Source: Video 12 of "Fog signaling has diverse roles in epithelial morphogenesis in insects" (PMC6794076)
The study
The authors study early embryos of the beetle Tribolium castaneum by live imaging and gene knockdown, and test what the Fog signalling pathway does in the shaping of epithelia. One tissue they examine is the serosa, an extraembryonic epithelium that spreads to surround the yolk and embryo.

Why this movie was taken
It is part of the description of normal, wildtype serosa cell behaviour during spreading, made before testing Fog in this tissue. The embryo is untreated except for injection of mRNA for GAP43-YFP, a membrane marker shown in greyscale. One close-up panel shows part of the forming serosa. Five cells carry coloured dots (purple, orange, green, blue, magenta); the dots are tracking labels added afterwards, not fluorescence. The field of view was manually stabilized to follow this group, so overall tissue movement is largely removed. Anterior is left. The printed clock runs from 0 to 70 min, with about 15 distinct frames (so probably about 5 min apart). A scale bar is drawn but its length is not stated.

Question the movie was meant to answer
Do the tracked serosa cells keep or change their arrangement and neighbours over time, and if they change, how?

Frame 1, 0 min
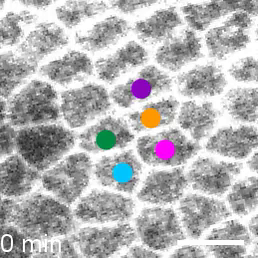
The serosa is a one-cell-thick extraembryonic epithelium, and here it is still forming. In *Tribolium* it arises from the anterior-dorsal blastoderm, and its cells flatten from a cuboidal to a squamous shape as the sheet expands over the yolk and the embryo (PMC6047830), without any serosal cell division (PMC7645651). Adherens junctions hold the sheet together, while cortical actomyosin tenses the cell edges. A sheet like this can gain area by cell flattening alone, with every neighbour kept, or its cells can also exchange neighbours by shrinking some junctions and growing others, which would let the tissue flow and relieve stress. Tracking five cells in an otherwise normal embryo tests which of these happens.

At the start, the sheet is continuous and closely packed. GAP43-YFP marks the membranes, which enclose polygonal cells of unequal size, with no gaps and no cell evidently dividing. The five tracked cells form a compact cluster. The purple- and orange-tagged cells are narrow and share a long border, and the orange cell also lies against the magenta one. The green cell borders the blue cell and sits beside the orange and magenta cells, so several short contacts meet at the cluster's centre. Such short junctions are plausible places for remodelling, but one frame cannot show whether they are shrinking, growing or stable.

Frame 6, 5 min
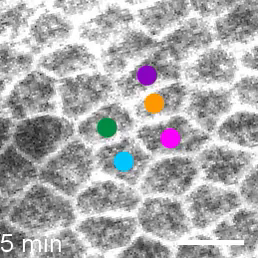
The sheet moves and stretches slightly as a connected epithelium, with no neighbour exchange visible in these 5 minutes. All five tracked cells keep their order: the purple cell still shares its long border with the orange cell, the orange cell still lies against the magenta cell, and the green cell against the blue. Their shared drift says little, because stabilization removes most tissue movement but not all of it.

Shape changes more than arrangement. The magenta cell reaches further toward the posterior, the blue cell is a little broader, and the green and magenta cells sit slightly further apart. This suggests mild stretching along the anterior-posterior axis, probably from early flattening or from pull by the surrounding tissue, though a small change in focal level could contribute. The junctions at the cluster's centre, between the green, orange, magenta and blue cells, remain short. GAP43-YFP signal there is too broad to tell whether any contact is shrinking, so remodelling remains possible but unshown.

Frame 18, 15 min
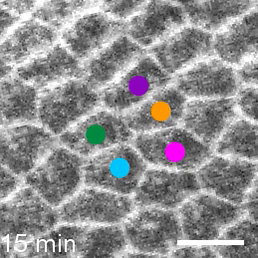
The serosa cells keep stretching along the anterior-posterior axis, still without a completed neighbour exchange. The green-tagged cell elongates most, tapering toward the anterior, and the orange and blue cells lengthen more modestly. The green cell moves away from the orange and magenta cells along this axis, while the cluster as a whole does not widen across it. Tissue tension along the axis could produce such anisotropic strain, but these images do not measure force; cell flattening alone would be expected to widen cells more evenly.

One candidate for remodelling lies at the green cell's anterior tip. Its short border with the cell in front narrows toward a point, bringing the untracked cells on either side of it close together. A shrinking junction that nears a four-cell vertex is the usual first step of neighbour exchange, but this one may recover. At the cluster's centre, the green cell still meets the orange cell and, by a short edge that is just discernible, probably also the magenta cell, so the blue and orange cells remain apart.

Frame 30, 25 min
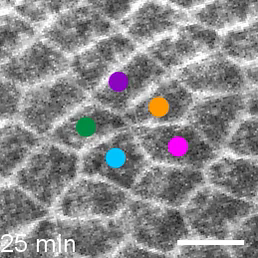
The serosa cells keep extending along the anterior-posterior axis and now begin to lose contacts, although no exchange among the tracked cells is complete. The green and magenta cells move further apart along this axis, while the purple and blue cells draw about a tenth closer across it, which fits directional stretching better than even flattening. The short green-magenta edge can no longer be resolved, so these two cells have probably come apart.

The clearest shrinking junction lies at the purple cell's anterior end. There the purple cell's border with the untracked cell in front of it shortens markedly, drawing the green cell toward another untracked cell on the far side of that border. The purple cell's border with the green cell lengthens at the same time. These are the expected first steps of a T1-type exchange, in which cells lined up along the axis separate and cells on either side of it meet.

At the cluster's centre, the orange cell's anterior end and the green cell's posterior end taper toward each other, where the blue and magenta cells also nearly meet. These contacts are probably candidates for remodelling too, since little edge would have to be lost for one pair to separate. The near four-cell meeting at the green cell's anterior tip persists unresolved.

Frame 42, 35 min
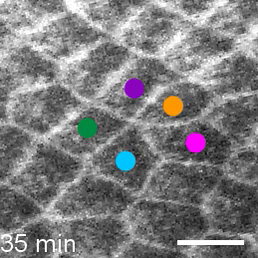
The serosa cells now appear to be partway through a neighbour exchange at the cluster's centre. The green and orange cells, whose tapered ends almost filled this region at 25 min, draw apart along the anterior-posterior axis. Their remaining contact shrinks to nearly a point, while the purple and blue cells close in on it from either side. By 35 min all five tracked cells converge on a small, rosette-like meeting point, with the blue cell tapered into a diamond that points at the purple cell. A short edge probably now joins blue and orange, keeping green and magenta apart.

Two neighbouring junctions shorten as well. At 30 min the purple cell and the untracked cell in front of it touch only at a sharp four-cell point, where the green cell meets an untracked cell opposite, and by 35 min no clear new edge has grown there. The blue cell's anterior border also shrinks to roughly half its length at 25 min. All these contacts lie across the stretching axis, so strain is being converted into rearrangement rather than only cell lengthening. In other epithelia, myosin contraction or external tension can drive such junction loss; membrane label alone cannot tell which acts here. No purple-blue border is resolved yet, so this exchange could still reverse.

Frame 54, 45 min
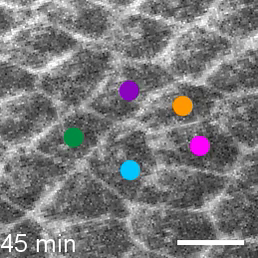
The serosa cells now complete a neighbour exchange: the green and orange cells have lost contact, and the purple and blue cells have become neighbours. At 40 min a short purple-blue border already separates the two tapered ends. By 45 min it has lengthened, the blue cell's pointed end has become blunt, and the green and orange cells lie clearly further apart. The contact that looked reversible at 35 min has therefore resolved into a T1-type rearrangement.

The new junction grows roughly along the anterior-posterior axis, so the exchange carries the green and orange cells apart along the direction in which the cluster was already stretching. Intercalation thus adds to cell elongation, and probably relieves some of the strain. Pull from surrounding tissue or local actomyosin could drive it. The orange-magenta border persists, so remodelling is selective.

A second exchange of the same polarity opens beside the green cell. From the four-cell point at the purple cell's anterior end, a short edge between the green cell and an untracked cell appears at 40 min and is longer at 45 min, parting the purple cell from its former anterior neighbour. The blue cell's anterior border has meanwhile closed to a four-cell point, so a third exchange may follow.

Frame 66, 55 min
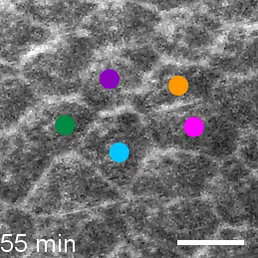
The serosa cells consolidate the neighbour exchange instead of reversing it. The purple and blue cells keep their new shared border, which is broad at 50 min and stands out as a distinct line along the anterior-posterior axis at 55 min. The blue cell has lost its pointed shape and become a rounded polygon, as expected once its tip opens into a stable edge. The green and orange cells stay apart on either side of it, so the new arrangement holds for at least 10 minutes after the exchange.

The second exchange also holds: at 55 min a strong membrane separates the green cell from the untracked neighbour it gained beside the purple cell. A third now opens on the green cell's other side. The blue cell's anterior border, a four-cell point at 50 min, is replaced at 55 min by a short edge between the green cell and the untracked cell opposite, so the blue cell parts from its former anterior neighbour. Again the lost contact lay across the axis and the new one runs along it, so the green cell inserts between neighbours on both sides. The separation between green and magenta changes little overall. The orange-magenta and blue-magenta neighbours persist, although membrane contrast is weaker at 55 min.

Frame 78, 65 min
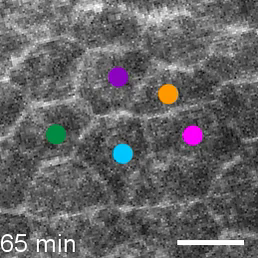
The serosa cells keep the purple-blue border for at least another 10 minutes, so the neighbour exchange looks like lasting rearrangement rather than a fluctuation. This border now runs almost in line with the orange-magenta border, and a faint blue-magenta edge meets that line. Any remaining blue-orange contact must therefore be very short, leaving these four cells near a common vertex that could remodel further, though no further exchange is resolved there.

The green cell moves further anteriorly, away from the purple and blue cells, so slow stretching along the anterior-posterior axis continues. The purple and orange tags come closer together, but the border between these two cells hardly moves, so this mainly reflects where the tags sit within the cells.

The green cell now has long edges with both untracked neighbours it gained. The one beside the purple cell is a clear, continuous membrane, and the one on the opposite side, where the blue cell lost its anterior neighbour, has lengthened since 55 min. These exchanges are therefore stable too, and the green cell's elongated flanks now fill the spaces between cells that once touched, as expected for intercalation that extends the sheet along this axis.

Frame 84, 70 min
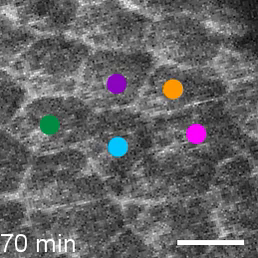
The serosa cells end the movie with the neighbour exchange still in place. The purple-blue border, first resolved at 40 min, remains as a faint line between the two cells, and the green and orange cells stay apart, so the new arrangement has lasted 30 minutes.

The cluster also lengthens a little more along the anterior-posterior axis: the green cell moves anteriorly while the orange and magenta cells move posteriorly. The purple and blue tags draw together across it, but mainly because the purple tag sits nearer the shared border, so this last step shows extension more surely than convergence.

The green-blue edge is no longer distinct, but membranes are smeared throughout, so this is not evidence of junction loss. The borders between the green cell and the untracked neighbours it gained on either side persist, the one on the blue cell's side only faintly. Wildtype serosa cells can therefore stretch and exchange neighbours within an intact sheet; the force responsible remains untested here.

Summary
The serosa spreads as a one-cell-thick sheet whose cells can gain area by flattening and relieve strain by exchanging neighbours while keeping their junctions. From 0 to 15 min the tracked cells mainly lengthened along the anterior-posterior axis. By 25 min junctions lying across that axis were shrinking, and by 35 min the green-orange contact was nearly a point and all five cells converged on a rosette-like meeting place. A purple-blue border appeared at 40 min and had lengthened by 45 min, separating green from orange. Two similar exchanges with untracked cells flanked it: the purple cell lost its anterior neighbour at a four-cell point at 30 min, and a new green border grew from there by 40 to 45 min; the blue cell lost its anterior neighbour at a point by 45 min, replaced by another green border at 55 min. These arrangements lasted to 70 min, though the last frames are faint.

From 0 to 70 min the green-magenta tag spacing grew about 2.5-fold, while the purple-blue spacing fell by roughly a fifth, with scatter from tag placement. The cluster therefore extended and narrowed as the sheet stayed continuous, with no cell evidently dividing. Tissue pull or junctional myosin could drive this; GAP43-YFP cannot distinguish them.

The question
The cells change neighbours. Green and orange start as neighbours and end apart, while purple and blue start apart and end as neighbours, in a T1-type exchange. Green also gains an untracked neighbour on each side. In all three, the lost contact lay across the anterior-posterior axis and the new one runs along it. Other contacts, such as orange-magenta, persist, so rearrangement is selective.

The movie answers clearly for this group: 0 and 15 min show the starting arrangement, 30 and 35 min the near-point contacts, 40 and 45 min the first new borders, 55 min the third, and 65 min their persistence. The 70 min frame supports the same arrangement less sharply. The answer is partial for the serosa as a whole, because one small group in one embryo gives neither the frequency of exchange nor its cause. In other work, serosa cells near the ventral leading edge exchange neighbours often while dorsal cells do not (PMC7645651); this close-up does not show how far the group lies from the edge.

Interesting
1. The cluster gains area while narrowing: the polygon joining its tags slightly more than doubles. Flattening and intercalation may therefore act together. Moderately sure, since tags are not cell outlines; segmentation in three dimensions could separate cell growth in area, shape change and exchange.

2. Five cells meet at 35 min, and green probably loses a short edge with magenta, between 15 and 35 min, before it loses orange; a short blue-orange edge is probably gained in between. The central exchange may therefore be two successive T1 events passing through a loose rosette. Moderate to low confidence, given blurred vertices and 5 min sampling; faster, sharper junction imaging with a myosin reporter would test this, and laser cuts would test tension.

3. The orange cell starts unusually narrow and broadens markedly by 35 min. Narrow cells may flatten later or yield more to strain. Moderately sure of the broadening, unsure of the cause, because focus could contribute; tracking area and height in many cells would show whether initial size predicts expansion.

